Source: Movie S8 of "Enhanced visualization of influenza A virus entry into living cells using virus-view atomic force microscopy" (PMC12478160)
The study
The authors build a low-force atomic force microscope (AFM), combined with a confocal microscope, and use it to film influenza A virus and the surface of living MDCK (dog kidney) cells during virus entry.

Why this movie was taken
It belongs to a drug control. EIPA is used as an inhibitor of macropinocytosis, to help separate surface shape changes linked to macropinocytosis from those linked to clathrin-mediated virus uptake. Left panel: live MDCK cell surface before EIPA; right panel: after 20 min of EIPA, both at 37 °C. Both are AFM height maps, with no fluorescence: brighter is higher, darker is lower, over a height range of 400 nm. The image is built up by a scanning tip. The caption does not mention virus, and does not say whether both panels show the same cell area. Each panel is 6.0 × 4.5 µm; scale bar 1000 nm. One frame every 5 s; the printed clock runs from 0 to 595 s.

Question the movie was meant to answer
Does EIPA treatment change the shape and dynamics of the cell surface, and if so, how?

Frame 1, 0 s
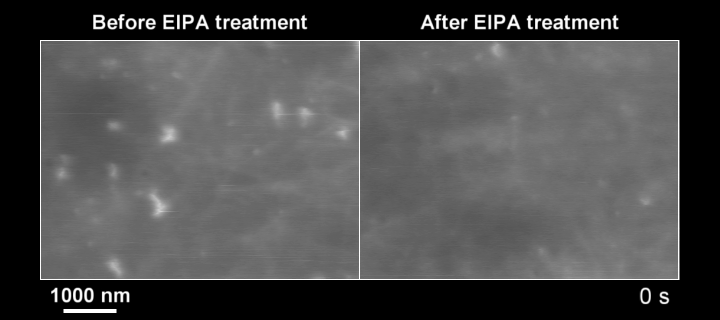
The top surface of a living MDCK epithelial cell is a plasma membrane stretched over a thin actin cortex. Actin polymerising beneath the membrane pushes it up into short microvilli and ruffles. In macropinocytosis, Rac1- and Cdc42-driven ruffles fold back and seal, trapping fluid and sometimes virus. EIPA blocks Na⁺/H⁺ exchangers; in other cells this acidifies the cytosol just under the membrane and stops Rac1 and Cdc42 from driving that actin assembly. Clathrin pits depend on it less, so the drug should help separate the two routes.

Before the drug, the cell already carries about ten raised protrusions on a gently undulating surface. Some are compact, while others are elongated or branched, the largest about half a micrometre long, which suggests small ruffles or clustered microvilli; height alone cannot tell these apart, and the tip broadens or bends soft structures. Faint broad ridges between them may be cortical actin bundles.

After 20 min of EIPA, the surface is much smoother, with only a couple of small, low bumps. That fits a loss of actin-driven protrusion, but the panels may show different areas, and one frame cannot reveal whether protrusions turn over or are macropinocytic.

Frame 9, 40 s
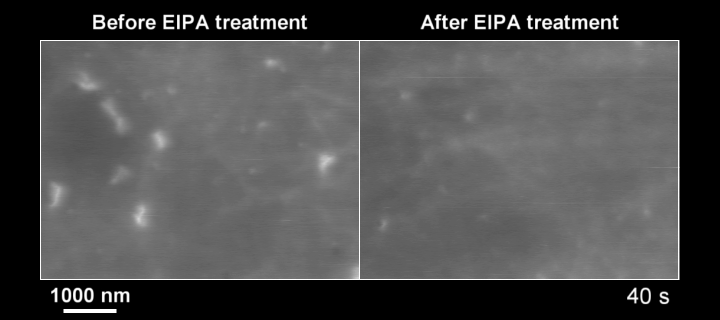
Before EIPA, the cell keeps rebuilding its protrusions within seconds, as expected if actin assembly and disassembly drive them. One compact bump lengthens from roughly 0.3 to 0.7 µm by 15 s, then thins into a narrow ridge. Two neighbours broaden into patches with raised rims, then contract again, while a pair farther off sinks until only a faint bump is left and another protrusion enlarges nearby. Most stay within a few hundred nanometres of their starting place, so local actin sites probably persist while the membrane above them changes shape. Microvilli clustering or bending under the tip could contribute. The rimmed patches resemble small ruffles or cups, but none visibly seals, so macropinosome formation is not shown.

After EIPA, the membrane is not frozen: small, low bumps fade and others appear, but none grows into a ridge. The drug-treated cortex thus probably still starts small protrusions but fails to build them up, if the two areas are comparable.

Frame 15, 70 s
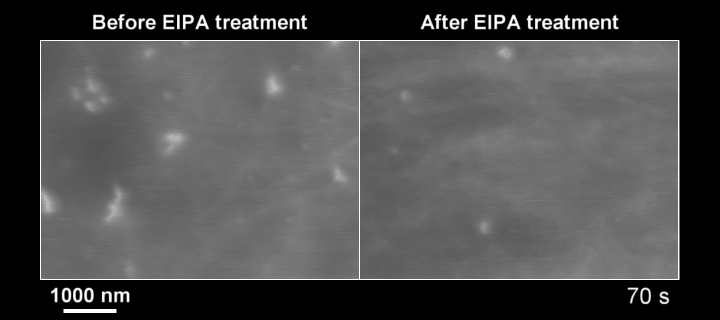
Before EIPA, the cell dismantles some protrusions while reshaping and moving others, as expected of a cortex with fast actin turnover. The long ridge sinks within about 10 s, probably as its actin support disassembles or contracts. Its neighbour thickens, then opens by 70 s into four bumps around a lower centre, about 0.7 µm across. This could be the broken rim of a ruffle or cup, or a microvillus cluster splaying apart; no closure is seen. Elsewhere, a small bump joins a larger protrusion to form one ridge, and a low bump grows tall. Several protrusions travel 0.25-0.5 µm in different directions, so this is not stage drift, and their actin sites are less fixed than I suggested.

After EIPA, the membrane raises a crescent that starts on one side of a small lower centre at 55 s, curls round it by 65 s and fills in to a compact bump by 70 s. In other cells, a one-sided, actin-driven bulge covers a closing clathrin pit in this way (PMC10393992), so this bump may be a pit closing and not a failed ruffle; no clathrin marker is shown. A second compact bump rises from about 60 s. Neither makes a ridge.

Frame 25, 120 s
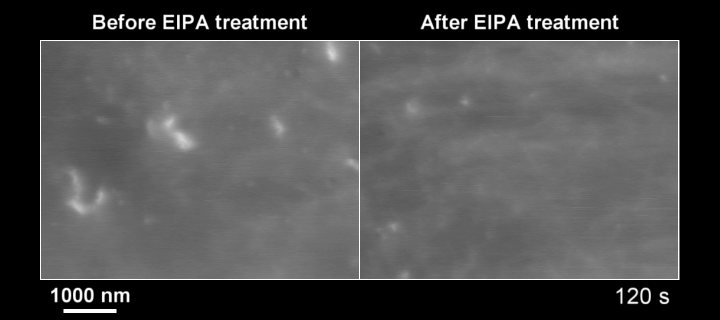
Before EIPA, the cell keeps merging and splitting its protrusions, probably as actin assembles in one part of a site while it disassembles in another. The four-bump ring breaks up by 85 s and shrinks to a faint remnant without closing, so it gives no sign of having sealed as a cup. A nearby ridge kinks, swings round and reaches about 1 µm, while another enters from the side and breaks into two bumps. By 120 s these appear joined as a U-shaped wall around lower membrane, resembling a curved ruffle still open on one side. One protrusion travels about 0.8 µm in 50 s while the central one spreads nearly in place, so sites differ in mobility.

After EIPA, one bump widens into a lobed patch about 0.3 µm across, then fades by about 105 s, while others bring the count to about six at 105 s. Another has stood since roughly 15 s. It shifts only about 0.3 µm and grows from about 40 to 80 nm tall by 110 s, without making a ridge. The treated cell can therefore keep a protrusion up for well over a minute; what it rarely does is spread one sideways, perhaps because Rac1-driven actin expansion is weakened.

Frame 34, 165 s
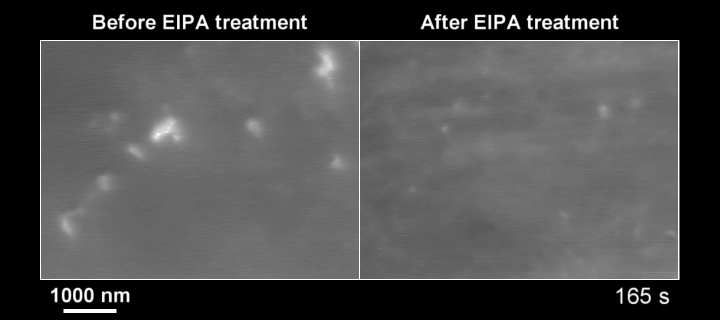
Before EIPA, the cell takes apart its U-shaped wall instead of closing it: by 130 s the wall has broken into about four bumps, and by 150 s two remain. These move apart, and at 165 s a low, thin ridge joins them over about 1 µm. This supports a transient, open ruffle or a loose microvillus cluster, not a sealing cup. The central ridge loses one arm by about 140 s while the other rises and folds into a tall wedge about 0.6 µm across, so actin support probably shifts within one site. Another protrusion flattens completely by 145 s, and a bump rises from 150 s about 0.5 µm away; with no remnant between them, this may be a new site.

After EIPA, the cell still replaces its bumps. One stays small and nearly in place from 130 to 160 s, so its limited size does not simply reflect a short lifetime. Another rises on the edge of a dimple roughly 0.1 µm wide that was open until 130 s, and the dimple is covered by 135 s, as a clathrin pit might be by its actin swelling; without a marker this is a guess.

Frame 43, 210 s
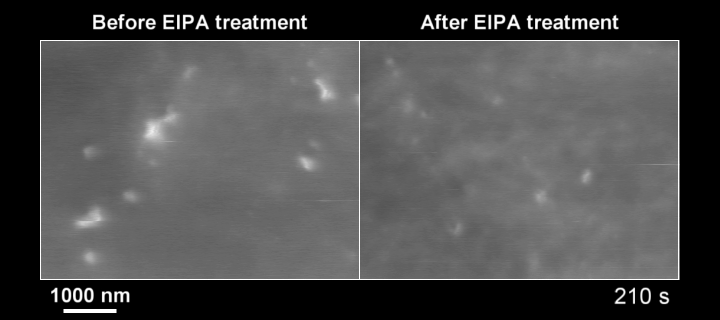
Before EIPA, the cell splits, joins and realigns protrusions within seconds, showing that a protrusion is a shifting assembly rather than a fixed unit. The thin ridge seen at 165 s is gone by 170 s. The bump at its far end grows tall by 180 s, spreads into uneven arms by 190 s, then divides into two; by 210 s one is an elongated ridge. Two bumps nearby give way to a low ridge at 190 s and then to a single bump. The central wedge loses its side arm, stretches to about 0.9 µm, hooks at its base, then contracts within 10 s. Actin growth probably shifts along a shared cortical line, though leaning microvilli could look similar. No cup closes.

After EIPA, the cell raises a 0.25 µm crescent that breaks into two dots. By 210 s it carries about seven small bumps, two of which grew over 10 s. One of these appears at 200 s where a dimple roughly 0.1 µm wide had stayed open from 180 to 195 s. Some of this turnover may therefore be pits closing under a local actin swelling, as known for clathrin in other cells (PMC5953504), and not small ruffles.

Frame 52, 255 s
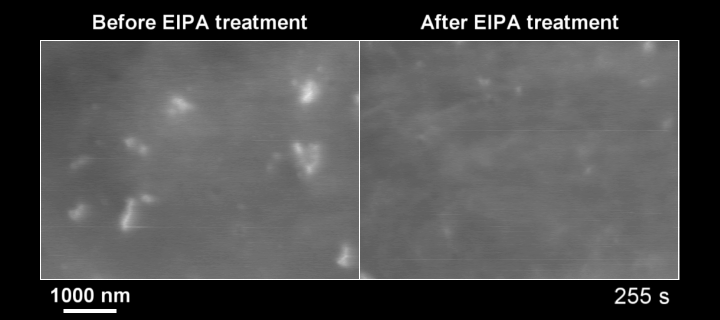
Before EIPA, the cell divides one large actin-supported protrusion into two with different fates, suggesting that each part has its own balance of actin assembly and disassembly. The central wedge splits by 220 s. One half broadens and persists, while the other sinks to a thin ridge and then two low dots, over 1 µm away. Meanwhile a low bump nearby rises by 225 s and extends into a ridge about 0.6 µm long, and a new protrusion grows far from both. Another bump notches, then opens into a V of raised membrane around a lower centre, about 0.5 µm wide. This could be a young ruffle folding into a cup or splayed microvilli; it has not sealed.

After EIPA, the cell holds several protrusions up without widening them. One stays about 70 nm tall and in place from 215 to 240 s before fading; another sinks slowly but lasts until about 250 s. Two more rise during the interval, at about 220 and 235 s, then subside. By 255 s mainly faint dots remain, although taller membrane appears at two edges. Small growth and upkeep continue; sideways growth is what is lacking.

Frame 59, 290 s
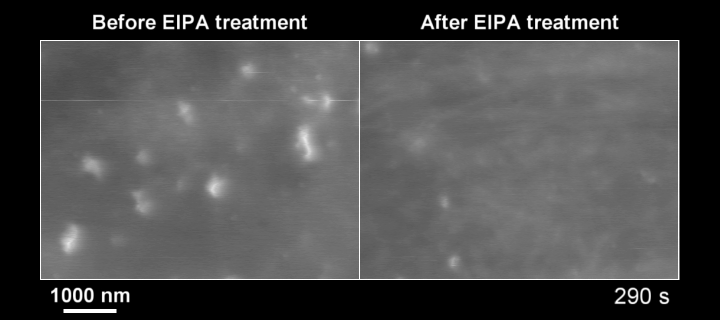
Before EIPA, the cell starts many protrusions but builds up only some. One low bump appears by 265 s and rises almost in place into a tall, compact protrusion by 290 s, whereas another fades within about 10 s. Failed initiation is therefore not unique to the drug. The long ridge peaks at about 0.7 µm at 260 s, fragments by 270 s and leaves a faint remnant, while its small neighbour grows into a lobed protrusion. The two may share a limited local supply of actin or its activators, though this is a guess. The V briefly draws together at 260 s, but splits by 265 s, reopens as an arch and zigzag, then straightens into a ridge by 290 s. This weakens the idea of a cup about to seal.

After EIPA, the cell raises two bumps from the edges of dimples about 0.1 µm wide. One bulge grows beside its dimple from 255 s, covers it by 270 s, peaks near 70 nm at 280 s, then flattens. The other dimple stays open until 270 s and is covered by 280 s. This order suits clathrin pits closing under a one-sided actin swelling, known from other cells (PMC10393992), though nothing here marks clathrin. A third bump stands for about 30 s without a visible dimple.

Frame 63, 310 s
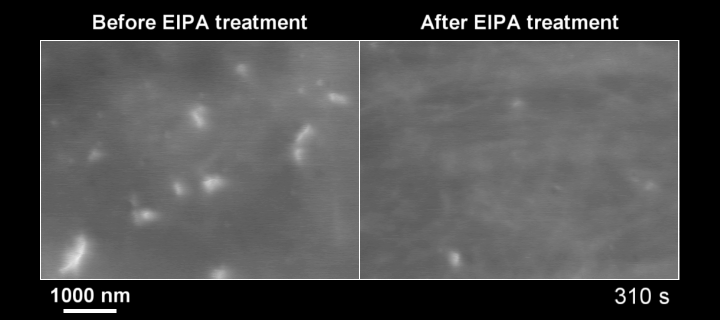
Before EIPA, the cell extends one protrusion steadily while dismantling others, so each site seems to set its own balance of actin assembly and disassembly. The ridge near the lower-left edge lengthens from about 0.5 to 0.8 µm in 20 s, roughly 15 nm/s, a plausible rate for actin-driven growth, though microvilli joining its ends could also contribute. The straight ridge from 290 s shortens, turns and bends by 305 s, then thins into a broken arc without closing. A notched protrusion sharpens into an L, then loses one arm by 305 s while the other rises, again suggesting that actin support shifts within one site. A neighbouring bump collapses after 300 s as a faint dot grows elsewhere.

After EIPA, the cell raises a new bump by 300 s, while another peaks and fades. One bump stays in place for the full 20 s and rises to about 100 nm without becoming a ridge: survival and height are possible, but ridge-like expansion is still missing. A dimple roughly 0.1 µm wide stays open to 305 s, and at 310 s membrane begins to rise on one side of it.

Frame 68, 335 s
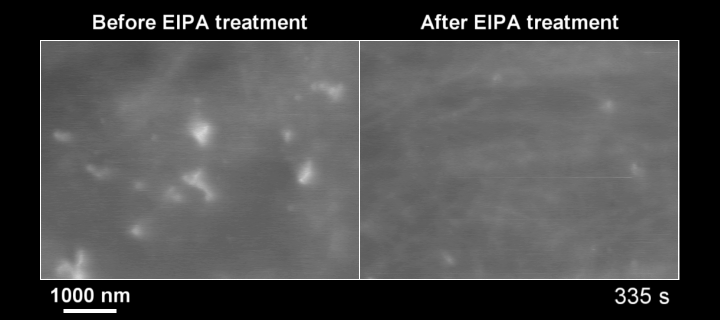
Before EIPA, the cell reshapes its existing protrusions more than it adds new ones, suggesting that actin assembly shifts along each site and changes its outline within seconds. The ridge near the lower-left edge stops lengthening, curls into a crescent by 320 s, and forks by 335 s without closing. Its steady extension was therefore only a brief phase. The broken arc separates into three bumps by 320 s. One is then lost, while the lowest grows into a tall ridge about 0.4 µm long. Near the centre, a protrusion divides into two unequal bumps by 325 s, then rejoins as a branched ridge of about 0.6 µm as its neighbour sinks. Leaning microvilli touching and separating could also produce such splits and joins.

After EIPA, the dimple with a raised edge at 310 s is covered by a bump at 315 s, and the membrane is nearly flat there by 325 s, as expected if a clathrin pit had closed, though no marker confirms it. The longer-lived bump stays tall until about 315 s, then subsides almost in place, never forming a ridge. Two new low bumps rise elsewhere by 335 s. Both fast and slow bumps remain small, so restricted actin expansion need not explain all of them.

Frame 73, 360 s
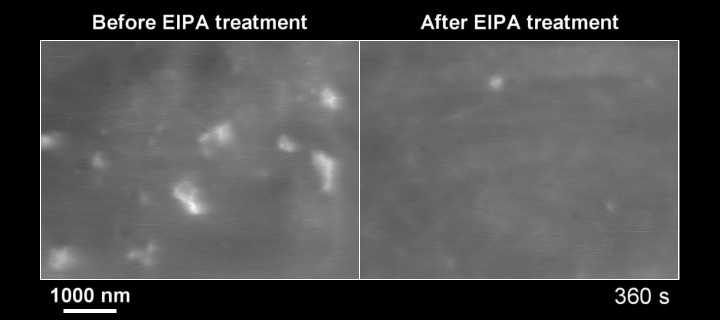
Before EIPA, the cell shifts growth between arms of the same protrusions, consistent with local changes in actin assembly. The branched central ridge straightens by 345 s as its low neighbour disappears, then gains a side wall by 360 s. Just above it, the compact protrusion opens into a V at 345 s and fills in to a rimmed patch, but one arm then sinks, so again no cup visibly seals. A ridge farther right lengthens from about 0.4 to 0.8 µm, the second sustained extension near 15 nm/s. Another shrinks to a dot by 345 s and then regrows, perhaps because its actin-assembly site survived.

After EIPA, two bumps fade, while one stays low for about 20 s and rises from about 35 to 85 nm between 355 and 360 s without spreading. The drug-treated cell can thus still build height quickly at a lingering site; lateral expansion looks more restricted. Two dimples, roughly 0.1 µm wide, open and stay open. They could be clathrin-coated pits or caveolae: in COS-7 cells, caveolar openings measured 80-120 nm and lasted over 400 s, while clathrin pits were wider and closed sooner (PMC5953504).

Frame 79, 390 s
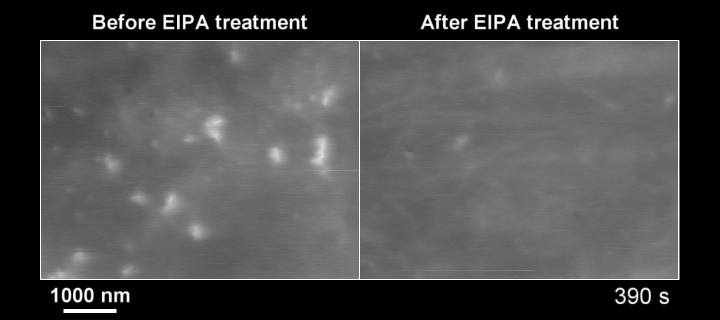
Before EIPA, the cell partly collapses several protrusions and rebuilds them in nearly the same places, so whatever promotes actin assembly there probably outlasts the raised membrane. The rimmed patch above the centre breaks into two low remnants and almost flattens by 370 s, then regrows into a notched protrusion about 0.5 µm across by 390 s. The ridge farther right thins into a chain, shortens by 375 s and lengthens again, while the bump between them also dips and recovers. Their similar timing hints at a shared regional signal or membrane tension, but the central protrusion behaves differently: it sharpens into a tall straight ridge at 365 s, sinks, then splits by 380 s into two bumps that separate to about 0.7 µm. No cup visibly closes.

After EIPA, the fast-rising bump peaks near 110 nm at 365 s, spreads to only about 0.3 µm, then fades in place. One of the two dimples seen at 360 s stays open until 380 s, and a bump replaces it at 385 s; membrane rises at the edge of the other by 390 s. Closure within tens of seconds argues against long-lived caveolae and suits clathrin pits, though no marker is shown. Faint long lines across the smooth membrane may be underlying cortical actin bundles.

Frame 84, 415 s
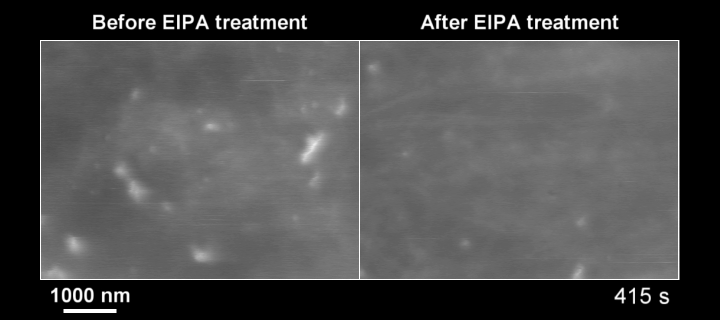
Before EIPA, the cell withdraws support from some protrusions while keeping others tall, so actin turnover looks locally controlled. The notched protrusion above the centre narrows, tilts and sinks to a small remnant over about 25 s, and the bump to its right vanishes by 410 s. The ridge farther right stays tall: it stretches, sheds a bump from its lower end by 405 s, then tilts as that bump fades. These different fates weaken my idea of a shared regional signal. Farther left, two bumps draw together into a chain by 415 s as their neighbour sinks, perhaps by actin growth or leaning microvilli.

After EIPA, the cell covers two more dimples. The one with a raised edge at 390 s is capped by 395 s and its bump lasts to about 410 s; another, open until 400 s, gains a one-sided bump at 405 s. The bump that rose over a dimple at 385 s stretches into a low, slanted ridge about 0.3 µm long by 395-400 s, then fades. In intestinal cell models, microvilli grow from the actin-rich side of clathrin pits (PMC13200699), so a pit site could feed a short protrusion here too; this is a guess without a marker. Before EIPA, a dimple near the upper left is likewise replaced by a bump at 400 s.

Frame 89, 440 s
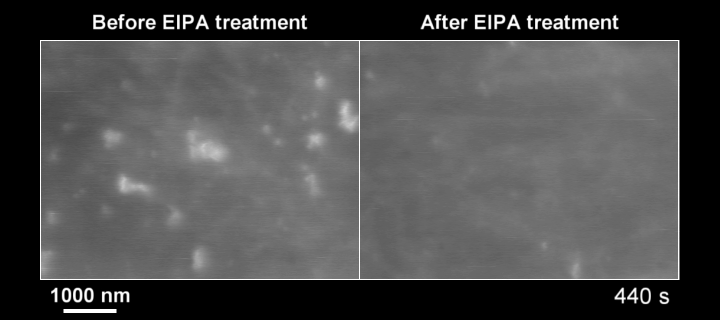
Before EIPA, the cell rebuilds its protrusion above the centre for a second time, strengthening the idea that a site promoting actin assembly outlasts the membrane it raises. The small remnant rises by 425 s, then broadens between 435 and 440 s into an uneven patch about 0.7 µm across, within roughly 0.4 µm of its starting place. The ridge farther right thins by 430 s and leaves a compact bump at its upper end, while its detached lower bump, which I described as fading, first recovers, then breaks up. Meanwhile the protrusion beyond them grows into a tall ridge about 0.5 µm long. Actin or its activators could be redistributing between neighbours, but independent turnover would look the same.

After EIPA, three low bumps arise at nearly the same time, stay in place and fade by 440 s without spreading. Two of them begin on one side of a small dimple, at 420 and 425 s, and cover it within about 5 s, which again suits pit closure more than a small ruffle that failed to grow. A narrow protrusion at the lower edge persists throughout, so the drug-treated cell can also maintain some actin-supported membrane.

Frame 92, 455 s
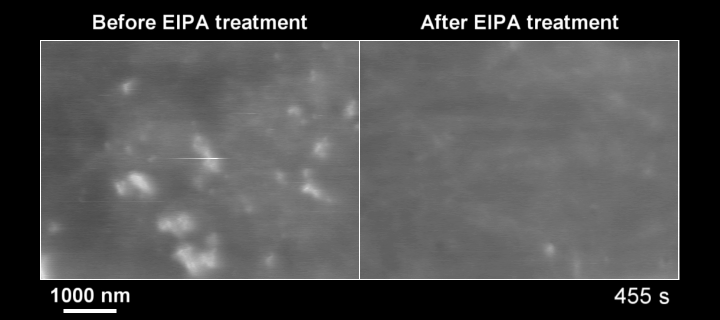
Before EIPA, the cell switches two neighbouring sites from compact bumps to broad protrusions, most likely through a local burst of actin assembly. The lower one doubles from about 0.35 to 0.7 µm wide between 445 and 450 s, then reaches 0.85 µm as raised walls around a notch open on one side. That is faster than the earlier 15 nm/s extensions, so growth at both ends, recruited neighbours or splaying microvilli may contribute. It resembles a young curved ruffle, but no cup has sealed. The bump just above broadens to about 0.7 µm by 455 s. Meanwhile the central patch narrows to a slanted ridge and a bump to its left collapses into faint dots. Farther right, the broken-up lower bump reassembles into a thin ridge, so its site outlasted the collapse.

After EIPA, the narrow protrusion at the lower edge sinks from 450 s, so its persistence was temporary. A dot beside it grows to only about 0.2 µm, again a modest expansion.

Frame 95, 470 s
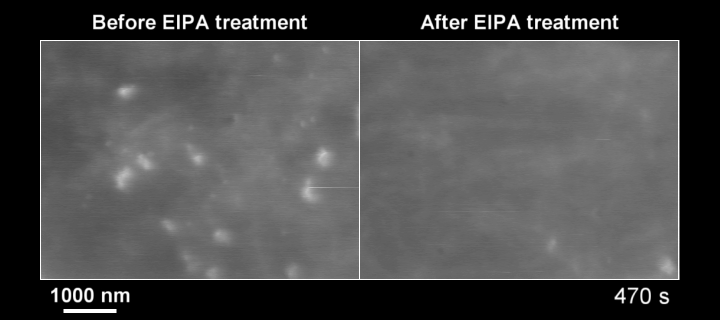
Before EIPA, the cell dismantles both broad protrusions about as fast as it raised them, so their expansion was a brief burst. The lower, notched one opens into separate arms by 460 s and sinks to low remnants by 470 s. Its walls break apart instead of meeting, which argues against a cup sealing. The one above loses its right half by 465 s, leaving a small bump. Rapid loss of actin support, by filament disassembly or contraction, is likely. The cell does not withdraw everything, though: a bump at the notched protrusion's upper right corner grows taller as the rest collapses. Farther left, two bumps join into a bent ridge, one arm sinks, and by 470 s they are separate again. The central ridge shortens to a compact bump, while one far to the right dips and recovers.

After EIPA, the lower bump elongates slightly, then fades, as another near the lower right corner rises to about 0.3 µm. Turnover thus continues, at smaller size.

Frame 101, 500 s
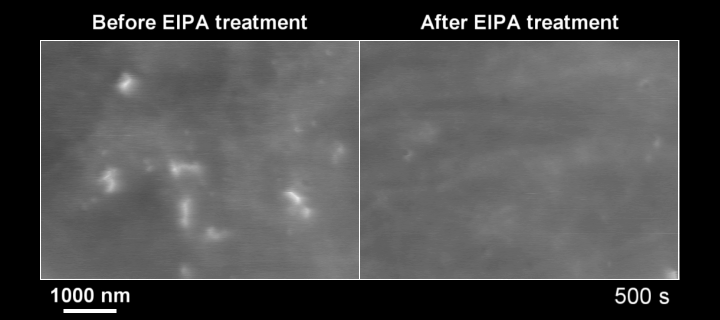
Before EIPA, the cell concentrates growth at a few sites while others sink, consistent with locally controlled actin assembly. The ridge at right straightens, rises and swells by 490 s into a tall patch about 0.5 µm wide, then thins within 10 s to a slanted ridge with a bump at its end. It could be a small ruffle folding or microvilli gathering and separating; no cup visibly seals. Its upper neighbour sinks as it drifts away. The central ridge collapses into two low bumps by 495 s and returns at 500 s lying crosswise, so the rebuilt protrusion does not keep its earlier orientation. Below it, a bump grows steadily into a ridge about 0.55 µm long. A dimple gains a raised edge on one side by 475 s, is covered by a swelling at 480 s and is nearly flat by 490 s, as a clathrin pit could be; there is no marker.

After EIPA, the cell does the same at two sites. One dimple is ringed on one side at 475 s and covered by 480 s; beside another, a crescent rises between 495 and 500 s. Other dots last 10-15 s. This small, one-sided activity continues under the drug, while no ridge forms.

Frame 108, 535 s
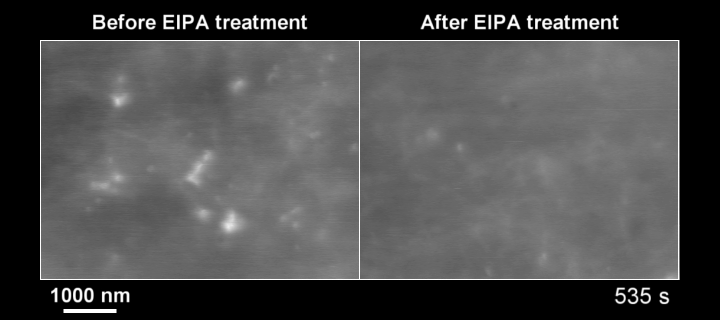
Before EIPA, the cell keeps its central protrusion alive while reshaping it, probably as actin assembly shifts within one site. The crosswise ridge shortens, broadens by 520 s into an uneven patch about 0.6 µm across, then narrows between 530 and 535 s into a slanted ridge about 0.7 µm long. Microvilli gathering and leaning could look similar. Just below, a new bump at 510 s appears to join the vertical ridge, which tilts and lengthens by 520 s, then sinks to a small bump as its neighbour grows tall. The upper-left protrusion widens and opens into an L by 530 s, then loses its upper arm instead of closing as a cup. The ridge at right breaks into low dots, while a bump started at 505 s near the top persists.

After EIPA, the cell spreads one low patch to about 0.45 µm across at 505-520 s, roughly 50 nm high, so sideways growth is not abolished, though it stays low. Two dimples are covered from one side, by 505 and 525 s; the second bump lasts to 535 s without spreading. Beside a third, still open, the membrane swells slightly by 535 s. Clathrin pit closure would fit, but no marker is shown.

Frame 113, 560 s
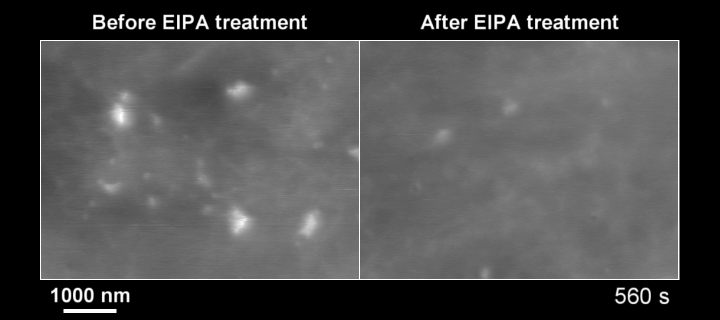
Before EIPA, the cell withdraws its central protrusion while building up three others, again pointing to actin turnover set site by site. The slanted central ridge thickens and turns upright by 545 s, then shortens, kinks and sinks to a faint trace by 560 s without closing. Meanwhile the low dots left from the broken ridge at right gather into a compact bump at 545 s, which extends to about 0.5 µm, so that site probably kept its actin-assembly machinery. The upper-left bump spreads into a notched patch by 545 s, but contracts into a tall, narrow protrusion rather than visibly sealing. The protrusion near the top dips, then recovers and broadens.

After EIPA, the patch that had spread by 520 s remains in place for the full 25 s as a bump near 0.3 µm, so its wider phase was brief but the site persists. The dimple beside the earlier swelling stays open until 545 s, and a bump covers it from 550 s and persists to 560 s. That order repeats what several earlier dimples did and suits clathrin pit closure under an actin swelling, although an unrelated protrusion is possible without a marker.

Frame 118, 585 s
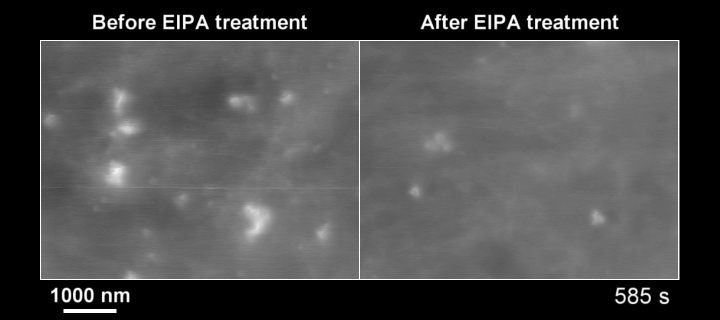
Before EIPA, the cell divides one protrusion and builds up another just below it, again consistent with actin assembly set site by site. The tall, narrow upper-left protrusion spreads at its base, resembles an inverted T by 570 s, and separates by 580 s into an upright ridge and a crosswise one. Below, a low crescent rises into a tall patch about 0.45 µm across by 580 s, then narrows. The lower wedge hollows on one side into a crescent about 0.7 µm long; it could be a curved ruffle or aligned microvilli, but it stays open. The ridge to its right breaks down by 570 s and partly regrows.

After EIPA, the persistent bump lowers at 565 s, then spreads from 570 s into a lobed patch nearly 0.5 µm across and about 60 nm high, its second wide phase. The drug therefore does not strictly cap lateral expansion, though clustering of separate bumps could contribute. Two other bumps start around small dimples: one as a ring with an open centre at 565-570 s that fills by 575 s, the other as two low rises flanking a dimple that merge by 580 s. Both reach about 80 nm and stay compact, again as expected if pits close under local actin, which remains a guess.

